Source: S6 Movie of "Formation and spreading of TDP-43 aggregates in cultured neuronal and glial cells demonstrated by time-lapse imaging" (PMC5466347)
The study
TDP-43 is a DNA/RNA-binding protein linked to amyotrophic lateral sclerosis and frontotemporal lobar degeneration. The authors differentiate an adult rat neural stem cell line into neurons or glia, deliver tagged human TDP-43 with adenoviruses, block the proteasome, and film living cells.

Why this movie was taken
It is a tag-swap control for a movie in which the two TDP-43 forms carried the opposite colours. Neurons derived from 1464RTBB3pSirius cells express DsRed-tagged full-length wild-type TDP-43 (red) and EGFP-tagged C-terminal fragment, residues 208-414 (green), with 0.5 µM of the proteasome inhibitor MG-132. The blue neuronal marker Sirius was captured only once, before filming, to avoid ultraviolet damage. The grey background looks like transmitted light (not stated). Single merged panel; one frame every 15 min; the printed clock runs from 0 to about 50 h. Scale bar 15 µm.

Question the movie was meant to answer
Where are the full-length protein and the fragment over time under proteasome inhibition, do they behave alike, and what, if anything, happens to the cells?

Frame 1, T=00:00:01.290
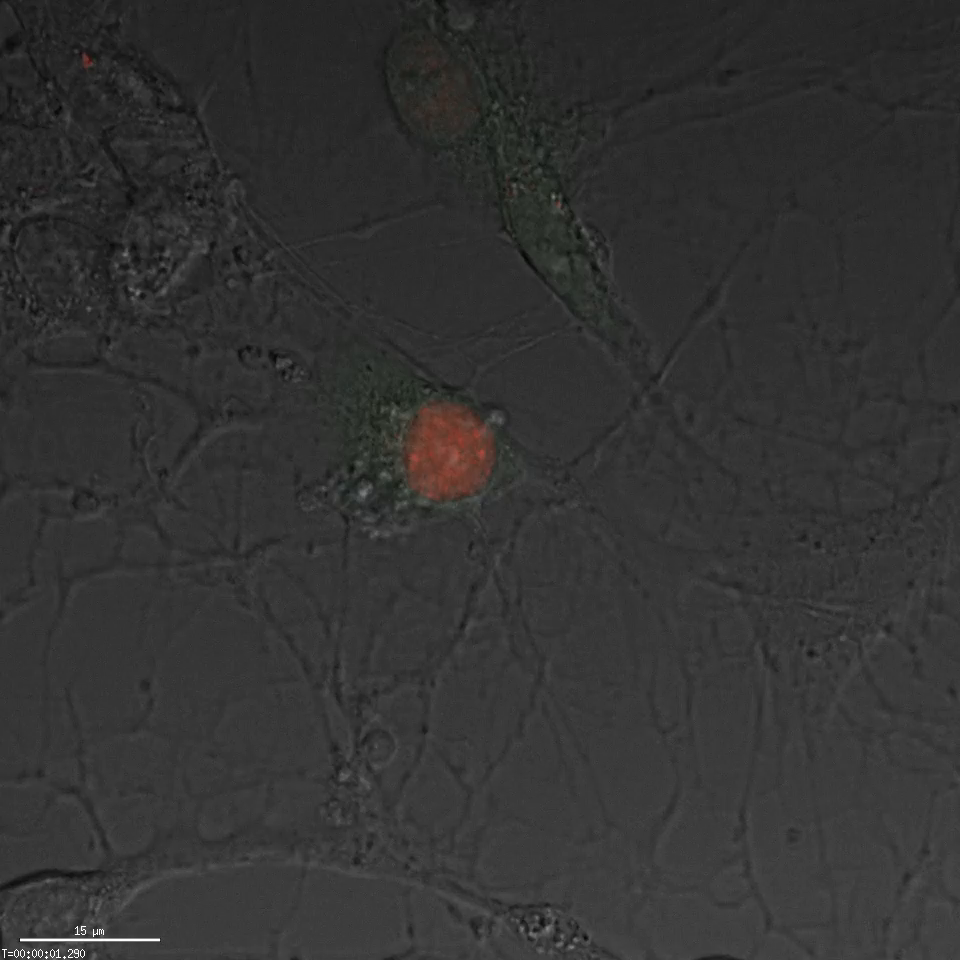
These neurons sort two forms of TDP-43 into different compartments. Full-length TDP-43 carries a nuclear localization signal and two RNA-recognition motifs, and it normally shuttles but resides mostly in the nucleus, where it regulates splicing and RNA stability. The 208-414 fragment lacks that signal, the first RNA-binding motif and part of the second, but keeps the aggregation-prone glycine-rich tail, so it should stay cytoplasmic and depend on chaperones, autophagy and the proteasome to avoid clumping. MG-132 removes the proteasome route, testing whether the fragment aggregates, whether full-length protein leaves the nucleus or joins it, and whether the neurons survive.

At the start the separation is intact. In the central neuron, DsRed–full-length TDP-43 fills a rounded nucleus, with brighter granules that are probably nuclear RNA-protein bodies, though DsRed's tendency to oligomerize could contribute. EGFP–fragment is faint and diffuse through the soma, with no obvious inclusion. A neighbouring neuron shows the same arrangement with less nuclear DsRed, probably reflecting lower expression, plus a few cytoplasmic DsRed specks of uncertain nature. The central soma is attached within a network of neurites; its vesicle-rich flank may be lysosomes or vacuoles, but it shows no clear sign of collapse.

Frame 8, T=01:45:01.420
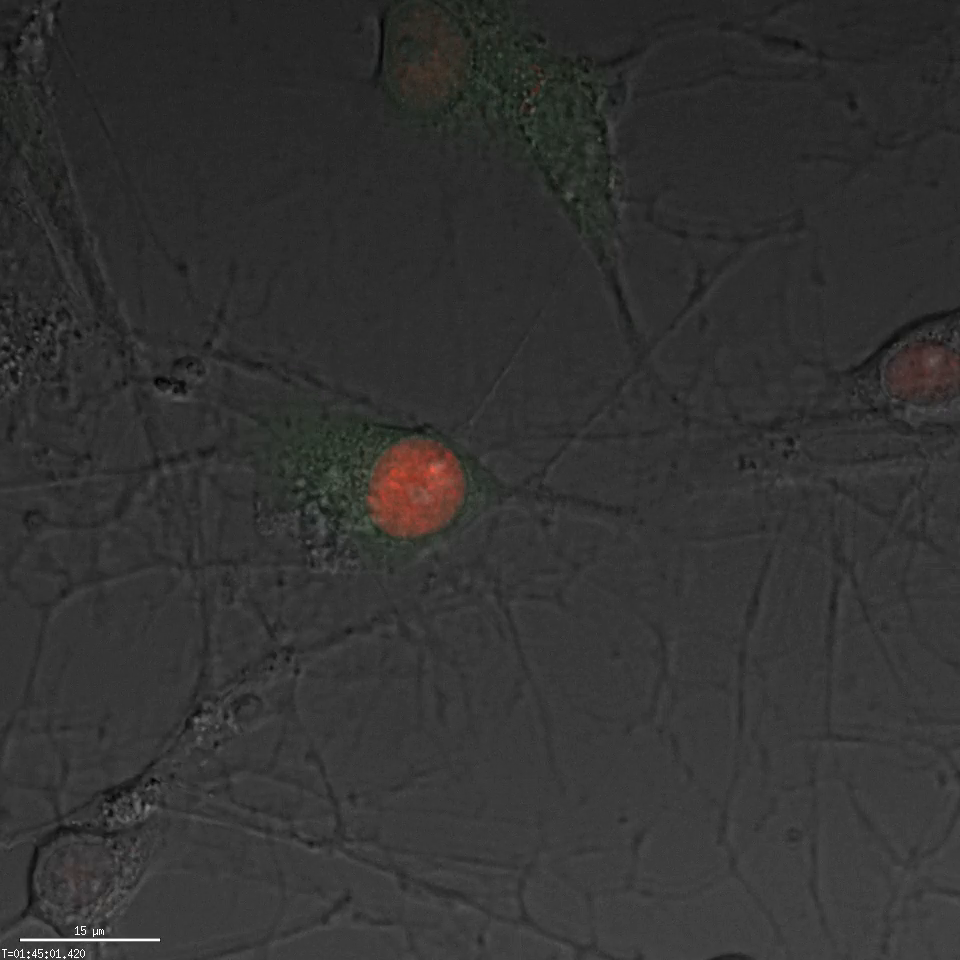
Both TDP-43 forms keep their separate addresses through the first 1¾ hours, while both pools grow. EGFP–208-414 signal in the central soma rises by roughly half, also brightening in the upper neuron, but stays diffuse to finely mottled with no compact inclusion. Full-length DsRed–TDP-43 gains about a third in the central nucleus. Slower degradation under MG-132 could raise both, but so would continuing expression from the adenoviruses and maturation of the tags, so the fragment's rise is not yet a specific sign of failed clearance. The nuclear pattern is coarser around a DsRed-poor spot, probably a nucleolus, and there is no sign of export.

The cells are still mechanically active. The central soma shifts by about 5 µm, the upper neuron's soma broadens, and the granular process below swings into a diagonal as its cell body, with a faint DsRed nucleus, moves into view. These differing directions argue for cytoskeletal traction and migration rather than stage drift. Another neuron arriving at the side has nuclear DsRed but little visible EGFP, so expression of the two constructs differs between cells.

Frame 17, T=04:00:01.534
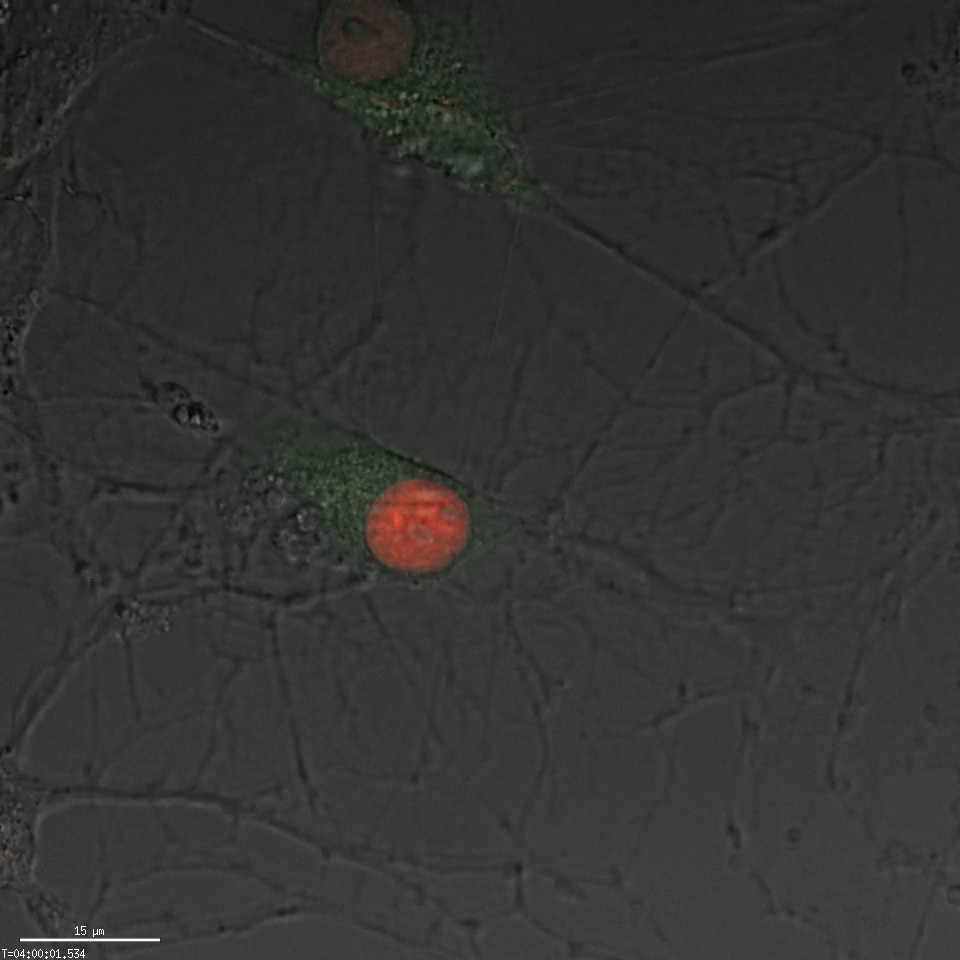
Proteasome inhibition has still not disturbed the sorting of the two TDP-43 forms at 4 h. DsRed–full-length protein stays inside the central nucleus, surrounding two DsRed-poor rings that are probably nucleoli. EGFP–208-414 fills the soma as a fine mottle with no dominant inclusion. From about 3¼ h a thin DsRed-poor line crosses this nucleus, probably a fold in its envelope or a neurite pressing on it; the border remains sharp, with no sign of leakage.

The upper neuron's cytoplasmic DsRed specks are now more conspicuous, some overlapping EGFP. They might be early co-aggregates, but lysosomes holding degradation-resistant DsRed, or autofluorescence, would look similar.

Motility remains strong. Between 2½ and 3 h, the upper neuron's tapered end abruptly shortens and turns, then pulls out along a new straight diagonal process, probably after an adhesion gave way. Two neighbours leave the field by migrating, not visibly dying.

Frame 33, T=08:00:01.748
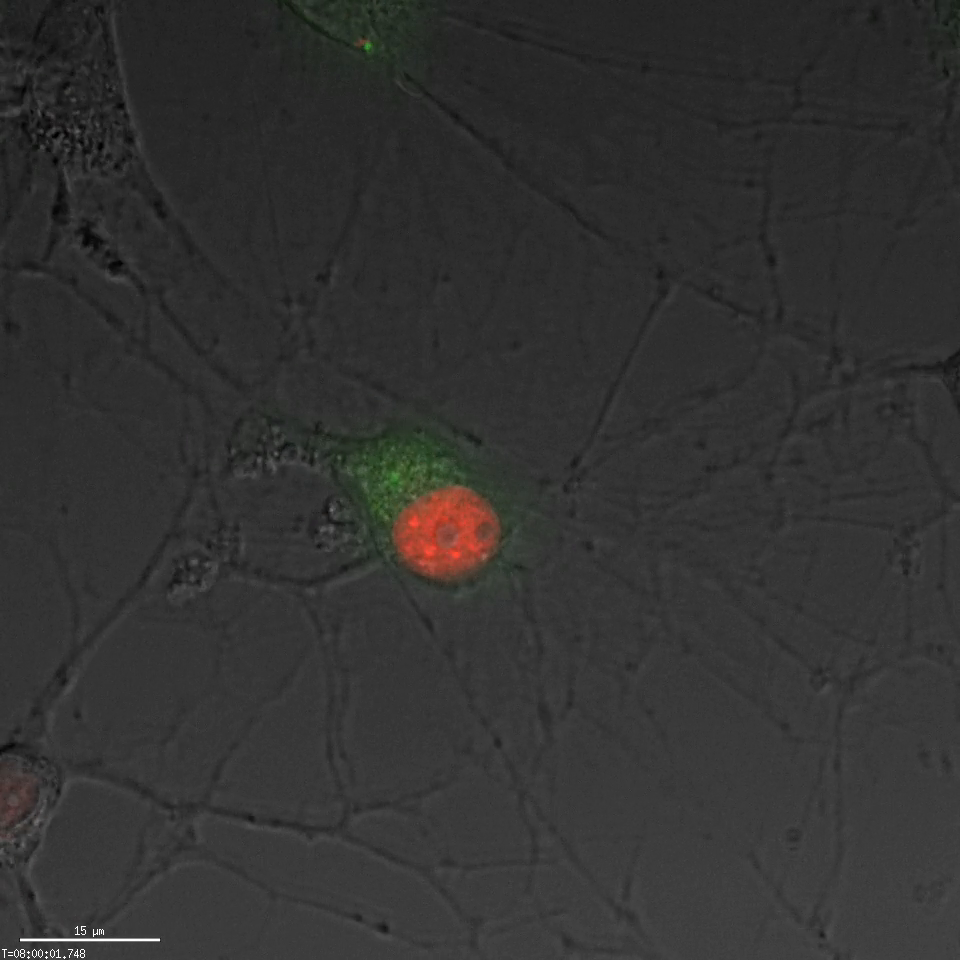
The central neuron is gathering its TDP-43 fragment beside the nucleus. From about 6¾ h, EGFP–208-414 brightens most in one juxtanuclear zone, where small spots are emerging by 8 h. This could be the start of an aggresome: in other cells, dynein carries misfolded protein along microtubules to the centrosome when the proteasome is blocked. The soma is also drawing in, leaving its vesicle-rich flank outside the compact EGFP-filled body, so thicker cytoplasm may account for part of the brightening.

DsRed–full-length protein remains nuclear, but several granules stand out more sharply by 8 h, probably from condensation under stress or rising expression. The nucleus slid clear of the thin line by about 6¾ h, favouring an overlying process over the envelope fold I suggested.

The upper neuron's nucleus migrates out of view. Its trailing cytoplasm holds a compact EGFP focus touching a DsRed speck, a stronger candidate co-aggregate, although a lysosome remains possible.

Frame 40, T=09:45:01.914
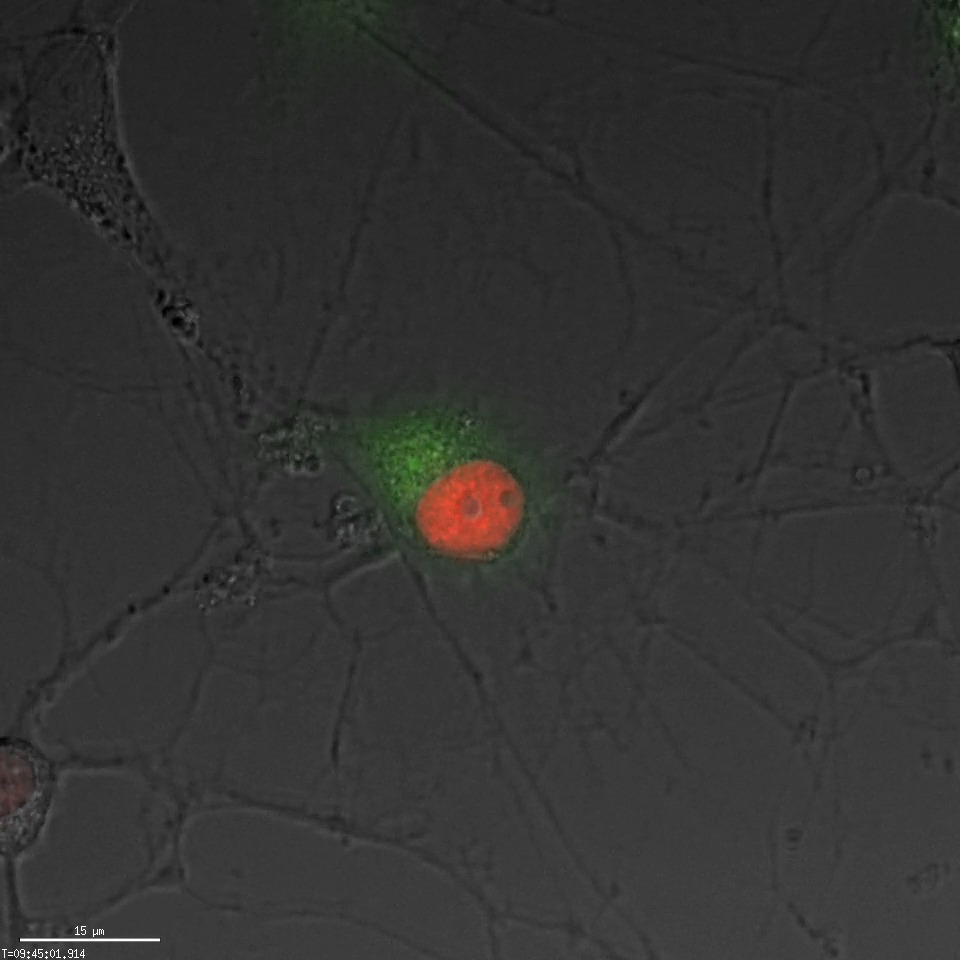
The central neuron keeps its TDP-43 fragment concentrated beside the nucleus, but has not packed it into an inclusion. EGFP–208-414 still forms a mottled cap with a few brighter spots, none of which grows into a dominant body by 9¾ h. This fits slow juxtanuclear collection while chaperones and autophagy probably still cope, although it could simply reflect where the cytoplasm is thickest.

Full-length DsRed–TDP-43 stays nuclear around two persisting nucleoli. Its granules fade into a more even pattern, so the sharpening at 8 h was not lasting condensation; these bodies may be reversible, or a focus shift may have blurred them.

The neuron carries nucleus and fragment cap together by about 4 µm, while a neighbour's granular process and dark vesicle cluster advance toward it. A vesicle-rich process therefore now reaches its flank, making that material's ownership uncertain. The upper neuron's cytoplasm withdraws, taking its candidate co-aggregate out of view before its fate is known.

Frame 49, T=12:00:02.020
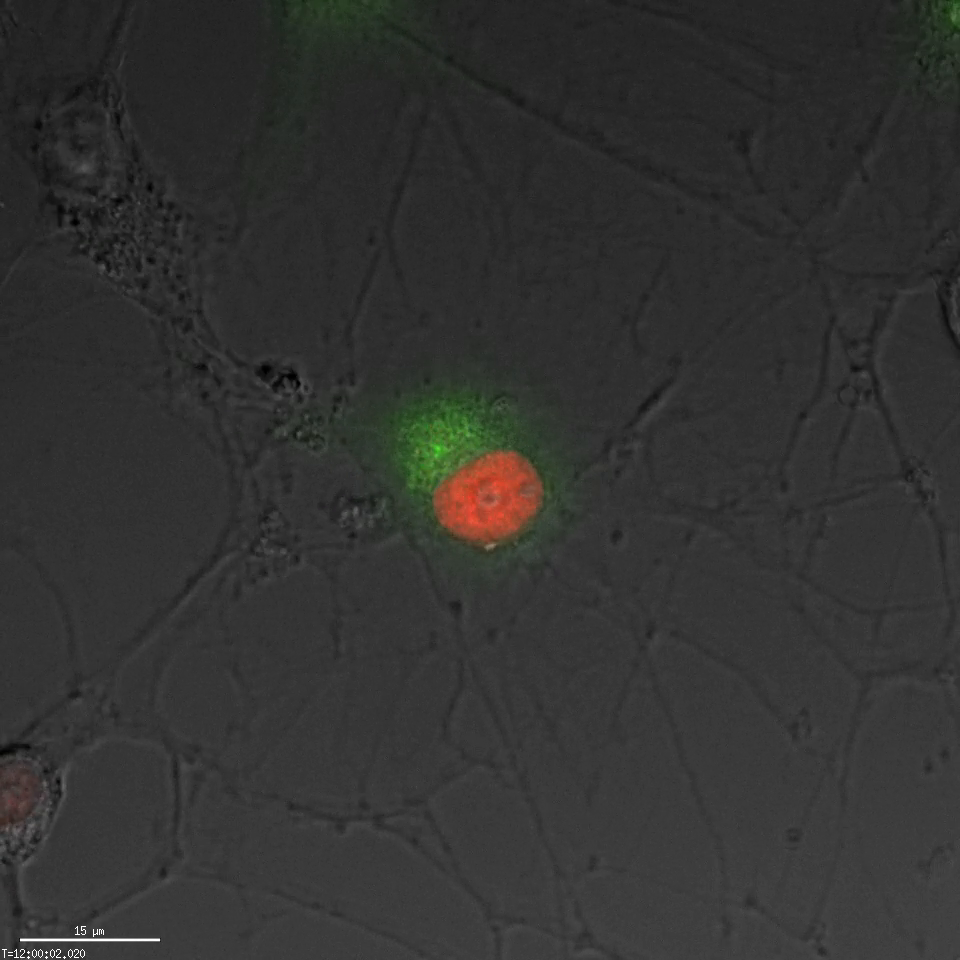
The central neuron is beginning to focus its TDP-43 fragment at one point. Within the juxtanuclear cap, an EGFP–208-414 spot persists from about 10 h and is the brightest by 12 h, still small and surrounded by fine mottle. The adjacent nuclear face has flattened slightly. A centrosome-centred aggresome could produce both, as could crowded organelles around a normal centrosome; without a centrosome or aggregate marker, this is only a candidate nucleation site. DsRed–full-length protein does not join it and remains nuclear, with less distinct nucleoli that probably reflect a small change in focus or nuclear tilt.

The neuron remains attached and shifts by only about 2 µm. Its neighbour advances faster: the dark vesicle cluster moves about 13 µm toward the central soma, and a nucleus without evident DsRed enters view behind it, consistent with nucleokinesis. Faint EGFP in the clump at the central neuron's flank suggests some of that material is its own, unless this is out-of-focus glow.

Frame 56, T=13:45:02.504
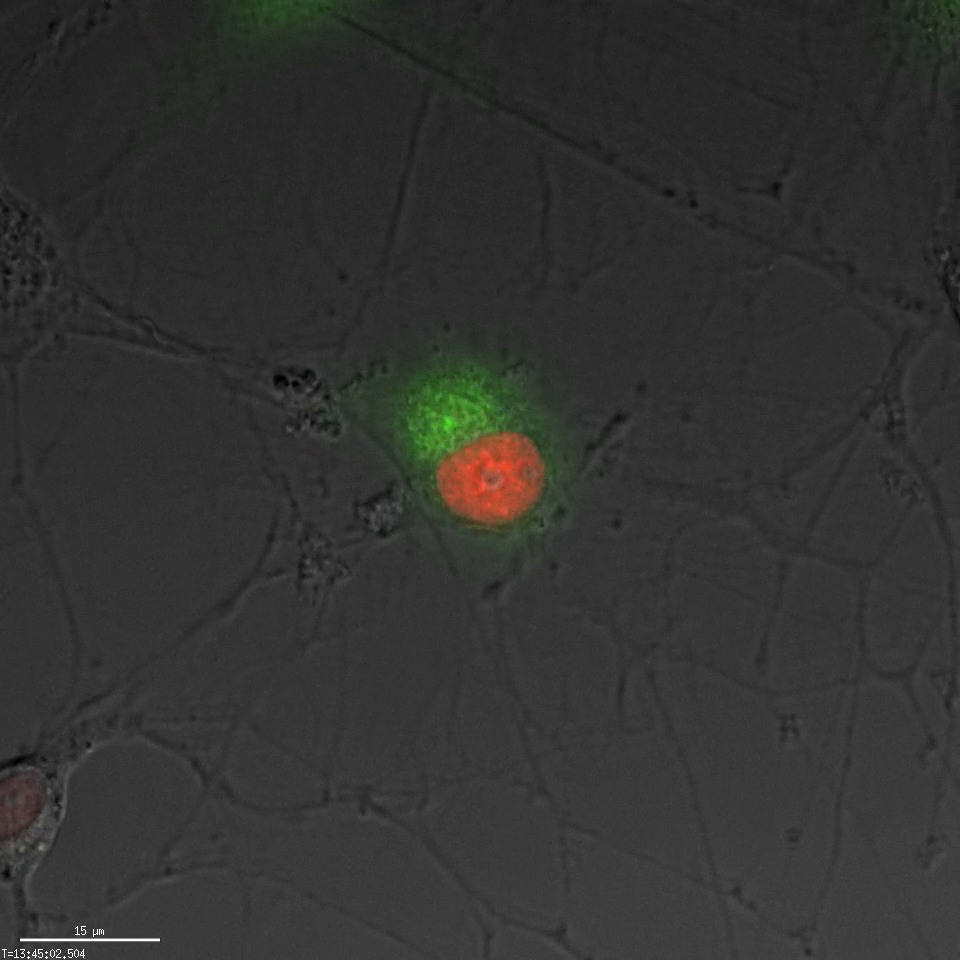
The central neuron keeps a focal point for its TDP-43 fragment without yet building an inclusion there. The EGFP–208-414 spot stays in the middle of the juxtanuclear cap as nucleus and cap shift together by about 2 µm, so it is probably tied to a stable structure such as the centrosome. It hardly grows, while the cap around it becomes slightly brighter and coarser, perhaps because fragment fills the gaps between crowded organelles or forms small clusters.

DsRed–full-length protein remains nuclear, and its nucleoli are again distinct, supporting focus or tilt as the cause of their earlier blurring. A tiny speck at the nucleus's far edge fades, leaving a thin DsRed arc, too little to call export.

The neighbour reverses: its nucleus leaves view within about half an hour and its soma follows, correcting my reading of sustained nucleokinesis toward the central cell. Its process straightens while the dark vesicle cluster stays at the central neuron's flank, suggesting adhesion there and tension along the process.

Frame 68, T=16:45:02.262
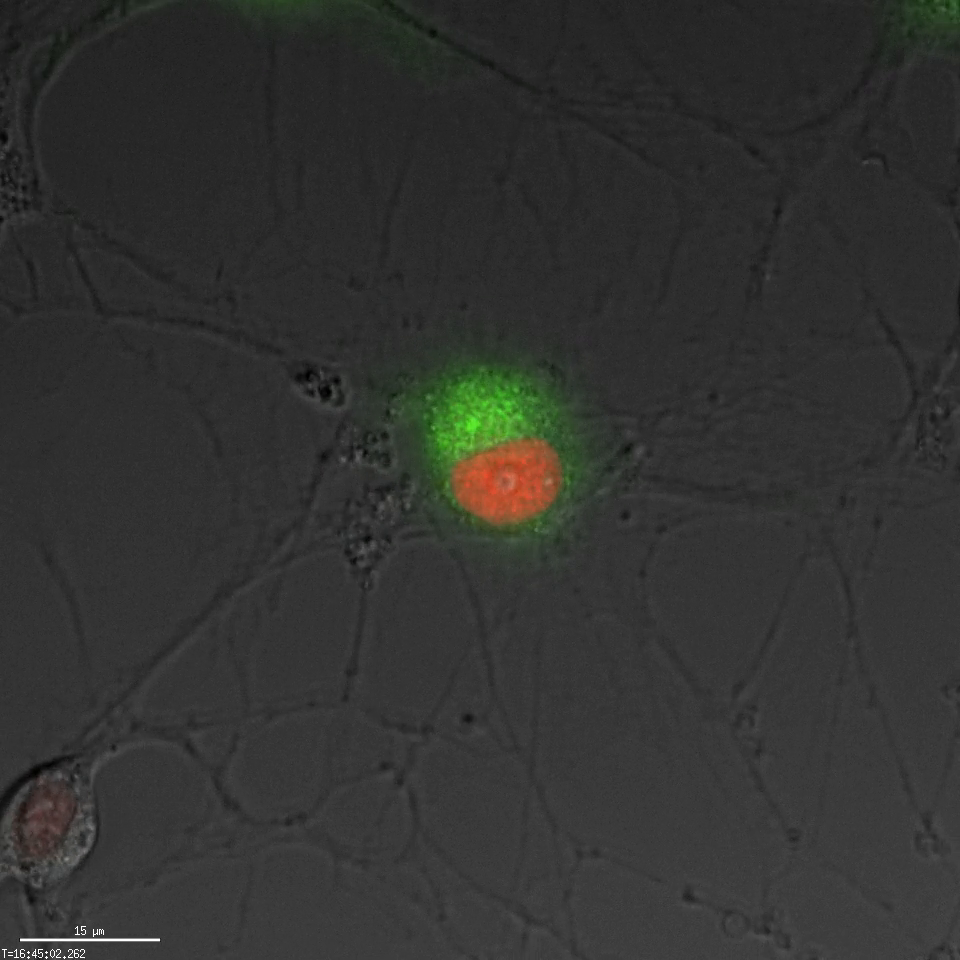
The central neuron is accumulating TDP-43 fragment faster than it packs it away. EGFP–208-414 brightens progressively through the juxtanuclear cap, especially after about 15 h, and fine EGFP granules become more evident in the cytoplasm around the far side of the nucleus. The central spot persists but barely grows and stands out less from the cap, weakening the idea that it is drawing in the surrounding fragment. Slowed degradation and continued synthesis could both enlarge this pool.

The nucleus flattens further where it meets the cap, probably pressed by crowded organelles or reshaped by the cytoskeleton. Full-length DsRed–TDP-43 remains confined there, in a finer, more even pattern, and the thin peripheral arc disappears without any cytoplasmic DsRed gain.

The soma stays attached, moving about 2 µm. Beneath it, a small dark swelling travels about 14 µm away after 15 h, perhaps a retracting neurite tip. The vesicle-rich clumps at the flank join and stretch along a neurite, which suggests traction.

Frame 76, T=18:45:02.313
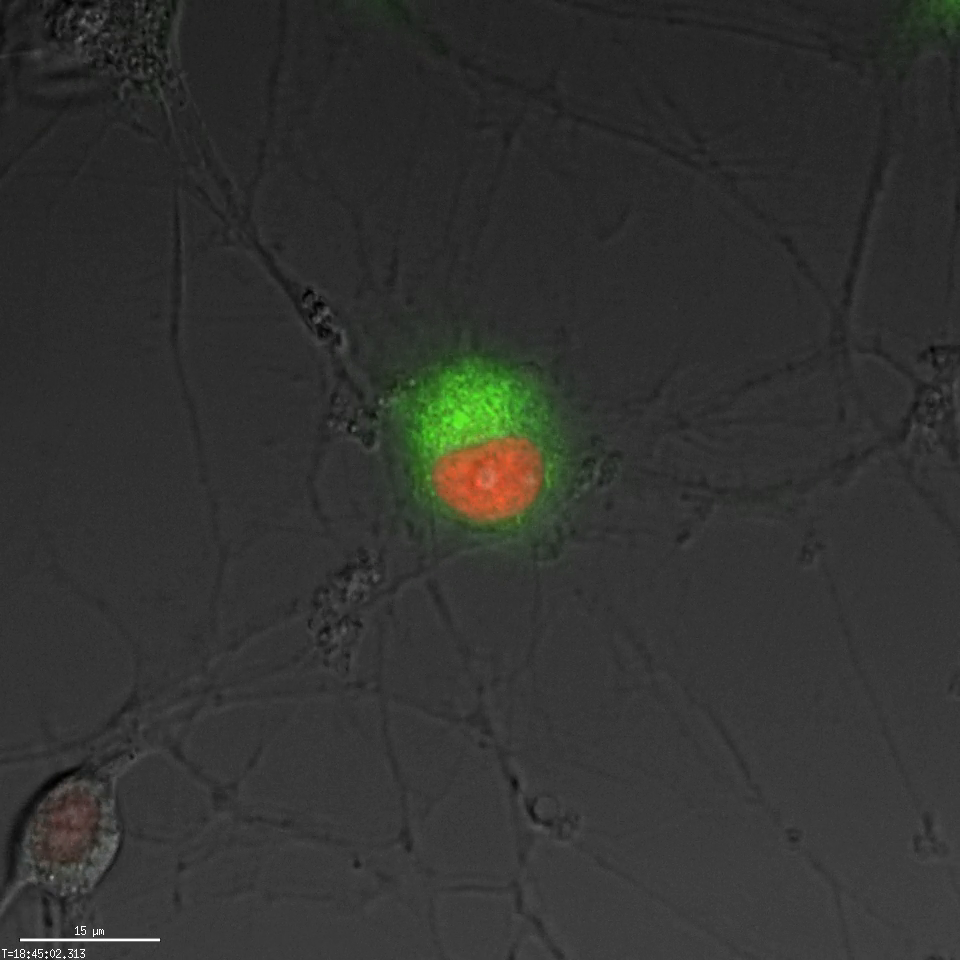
The central neuron keeps enlarging its TDP-43 fragment pool without visibly sealing it into one inclusion. EGFP–208-414 brightens modestly across the juxtanuclear cap and in the cytoplasm skirting the nucleus, while the central spot persists almost unchanged. This fits supply outpacing clearance, with the spot probably marking a stable centrosomal or organelle-rich region rather than a growing aggregate. The nucleus becomes more dome-shaped, its flat side against the cap, yet full-length DsRed–TDP-43 stays inside with no sign of joining the fragment. Mechanical deformation alone has evidently not breached the nuclear barrier.

The surrounding neurites rearrange faster. From about 17½ h, the lower vesicle-rich clump separates from the central flank and travels roughly 9 µm along a neurite, carrying no evident EGFP; it probably belongs to another process, and its joining with the upper clump was temporary. A granular neuron re-enters and its process swings straight, stretching the dark vesicle cluster lengthwise, consistent with tension. The central soma shifts only about 2 µm and remains attached.

